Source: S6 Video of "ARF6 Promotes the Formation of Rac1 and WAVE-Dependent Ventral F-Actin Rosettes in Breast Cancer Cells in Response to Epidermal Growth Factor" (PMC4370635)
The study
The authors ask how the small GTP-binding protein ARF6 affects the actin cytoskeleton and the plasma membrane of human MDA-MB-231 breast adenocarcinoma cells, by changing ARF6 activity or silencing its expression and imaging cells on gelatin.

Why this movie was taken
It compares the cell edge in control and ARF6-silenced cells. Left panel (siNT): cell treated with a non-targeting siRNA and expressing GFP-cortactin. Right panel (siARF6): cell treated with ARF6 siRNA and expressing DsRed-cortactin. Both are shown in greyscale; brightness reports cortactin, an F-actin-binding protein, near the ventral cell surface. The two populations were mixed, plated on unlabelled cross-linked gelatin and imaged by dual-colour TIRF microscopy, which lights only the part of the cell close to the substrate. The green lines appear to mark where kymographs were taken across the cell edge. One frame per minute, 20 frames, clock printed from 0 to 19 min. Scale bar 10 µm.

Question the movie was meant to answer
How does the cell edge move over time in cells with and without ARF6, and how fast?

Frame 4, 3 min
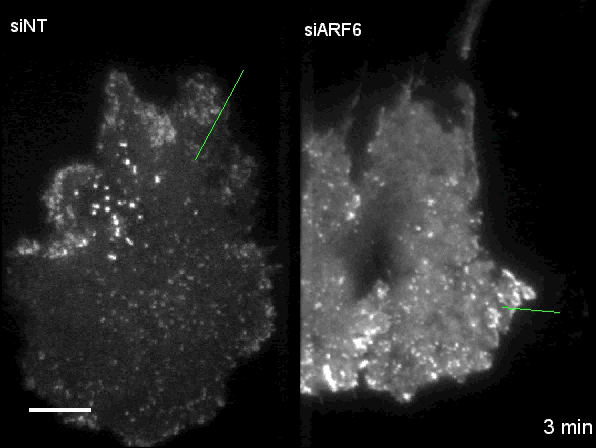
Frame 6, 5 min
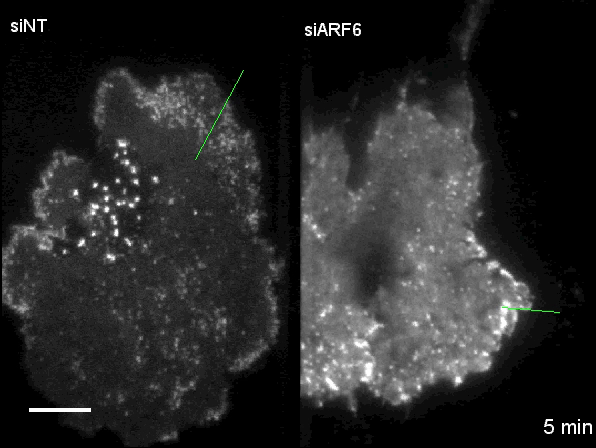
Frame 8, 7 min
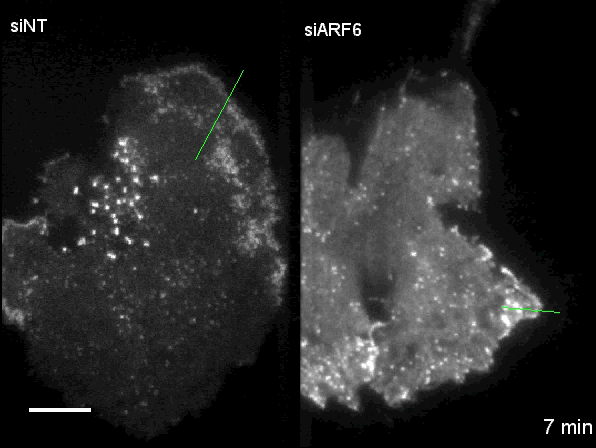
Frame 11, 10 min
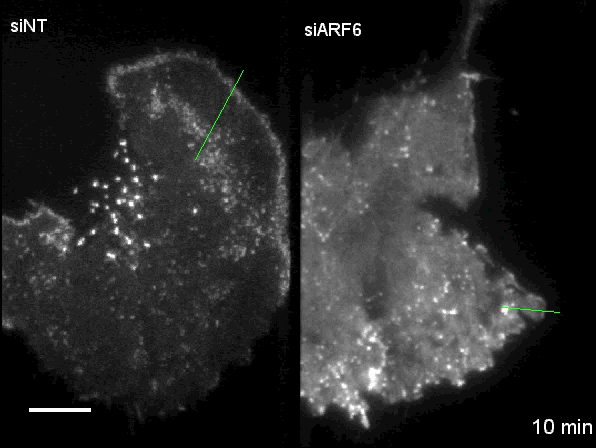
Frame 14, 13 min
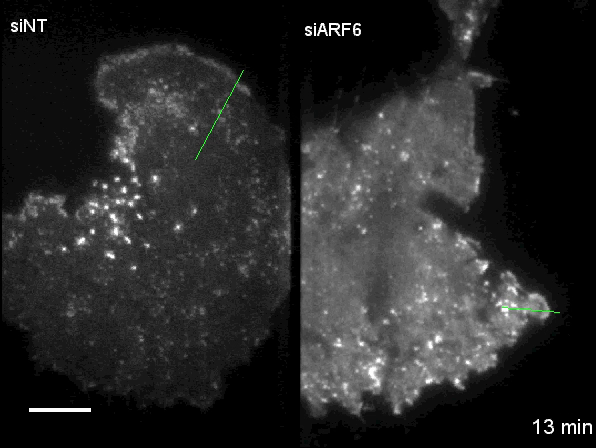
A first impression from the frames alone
Cortactin puncta stay fixed and lit while the ventral signal around them disappears and returns. Seen: many bright puncta keep their positions while the surrounding low signal falls almost to background (about frames 8-11 and 17-19), so some appear isolated outside the apparent cell margin. Signal later returns around the same spots (about frames 12-15 and 20). Established: TIRF shows only structures close to the substrate, and invadopodia have cortactin-rich actin cores. Inference: the puncta may pin small pieces of membrane to the gelatin while the sheet between them lifts or retracts, so they outlive the lamella and could guide its re-spreading. The background concerns edge speed, not this anchoring role.

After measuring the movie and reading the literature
Fixed cortactin dots rarely outlast retreating cell edge
In one breast cancer cell, 23 bright cortactin dots stay in place for about 19 minutes while waves and lobes come and go around them, but when a cell edge really withdraws over such dots most have already gone out, and the returning signal shows no sign of being guided by them.

The strongest test first: it went against the idea that the dots anchor the cell edge. In S5, the paper's long movie of the same conditions, 47 fixed control-cell dots were visible ten minutes before the edge withdrew over them. Only 12 were still visible when it left, and 10 of those faded within 1-4 minutes. Dots that were never uncovered were lost in only about 10% of ten-minute windows. My first impression, from four selected examples, was the opposite and does not survive counting.

What is seen in the movie itself is sound but narrower than described. In one cell, 23 dots were followed for at least 18 of 20 frames, mostly moving less than 0.25 µm. The signal between them rises and falls several times. In frames 8-11 it stays at or above the quiet ventral level for most dots; this is a rosette or lobe passing over, not the sheet vanishing. At frames 17-18 it is intermediate. Real isolation reaches 2 to 4 of 29 dots, depending on threshold. The clearest lasts about three minutes and goes out; another fades; another recovers with its surroundings.

Guidance of re-spreading also failed its test. Recovering pixels were no nearer to dots than pixels that stayed dark (AUC 0.47-0.55 in four transitions; 0.68 in a fifth with seven pixels), while nearness to the existing bright front predicted recovery (0.79-0.97). Effects within 0.6 µm of a dot are untested.

The best reading is ordinary: long-lived invadopodia-like dots on gelatin with rosettes and lobes crossing them. Their identity is inferred from position, lifetime and Fig 2G, where similar dots sit over gelatin holes. The paper reports the rosettes, cites invadopodia lasting over an hour, and shows this cell in Fig 2E without discussing the dots. Published adhesive actin waves bring membrane closer to the substrate and then release it, so no anchor is needed for the rise and fall.

What remains as new is small: in one S5 field, dots tend to go out shortly before the edge withdraws. A melanoma study found cells slower while invadopodia are present, which is compatible. Cause is untested; lifting could dim dot and sheet together. A membrane marker with interference reflection, plus TKS5 and labelled gelatin, would decide.

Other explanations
1. Anchors that outlive the lamella and guide its return (first reader). The tests it needs: (a) dots survive withdrawal: came out mostly against, 12 of 47; (b) returning signal meets dots first: came out against. Recovering pixels were no nearer to dots than those staying dark (AUC 0.48, 0.55, 0.47, 0.54), while the same measure detected nearness to the existing bright front (0.79, 0.92, 0.93, 0.97). A fifth transition with only 7 recovering pixels gave 0.68, and one bin with 10 recovering pixels 0.69; the other bins were near or below 0.5. Pixels within 4 px of a dot were excluded; (c) membrane held at dots: cannot be run without a membrane marker. For it: y192 x76 stays about 3 frames after the sheet leaves. 0.06 with guidance.
2. Sheet stays in contact and only cortactin changes (the reader's refuter). Fits the interior, where signal settles to the quiet ventral level; does not fit the left lobe, which goes to outside level (13) from frame 10 and stays. 0.5 interior, 0.15 margin.
3. Partial lifting between dots at frames 17-18 (level 26). Not separable from thinning or cortactin loss. 0.35.
4. Endosomal or clathrin-type dots. Fixed position argues against motile endosomes; static clathrin structures not excluded. 0.15.
5. Debris or camera artefact. Joint jitter and brightness changes argue against for the cluster, 0.02. One S5 spot stayed isolated about an hour; treated as possible debris and excluded from the 47.

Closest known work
Nearest: PMC4370635 (source, opened in passages). Same cell; long-lasting invadopodia and passing rosettes stated. Left over: the fate of dots at a withdrawing edge.
PMC10006204 (melanoma invadopodia, opened in passages): invadopodia last minutes to hours; migration is slower during their lifetime (0.180 µm/min) than before (0.232) or after (0.222) disassembly. Same: dots present go with less movement, consistent with dots going before the edge moves. Differs: whole-cell speed, no local edge withdrawal.
PMC3206032 (adhesive F-actin waves, opened in passages): TIRF-IRM shows waves bring membrane closer, then it is untethered. Same: signal can rise and fall with a wave. Differs: U2OS, described as distinct from invadopodia.
PMC4103095 (automated invadopodia tracking, opened in passages): lifetime and distance to edge measured; no withdrawal analysis in passages read.
PMC3085414, PMC3423073: seen in search only, not opened.

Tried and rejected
My own first conclusion, that stranded dots generally outlast the edge by 3-8 min, rested on 4 S5 examples chosen because they outlasted it; counting all withdrawals reversed it. Guidance by dots: against, with a working positive control. Matching this cell to S5: best score 0.44, no match. First S5 exposure list (10 tracks): 4 static bottom-row features consistent with the scale bar, 1 lobe edge, 1 possible debris. Loss of exposed dots in this movie: 1 of 8 exposed dot-frames against 2 of 171 and 4 of 357, too few. Main siARF6 gave 1 hit exposed from frame 2 for 3 frames, not checked by eye. Lift height from TIRF level: rejected, grey levels quantised and display scaling unknown.

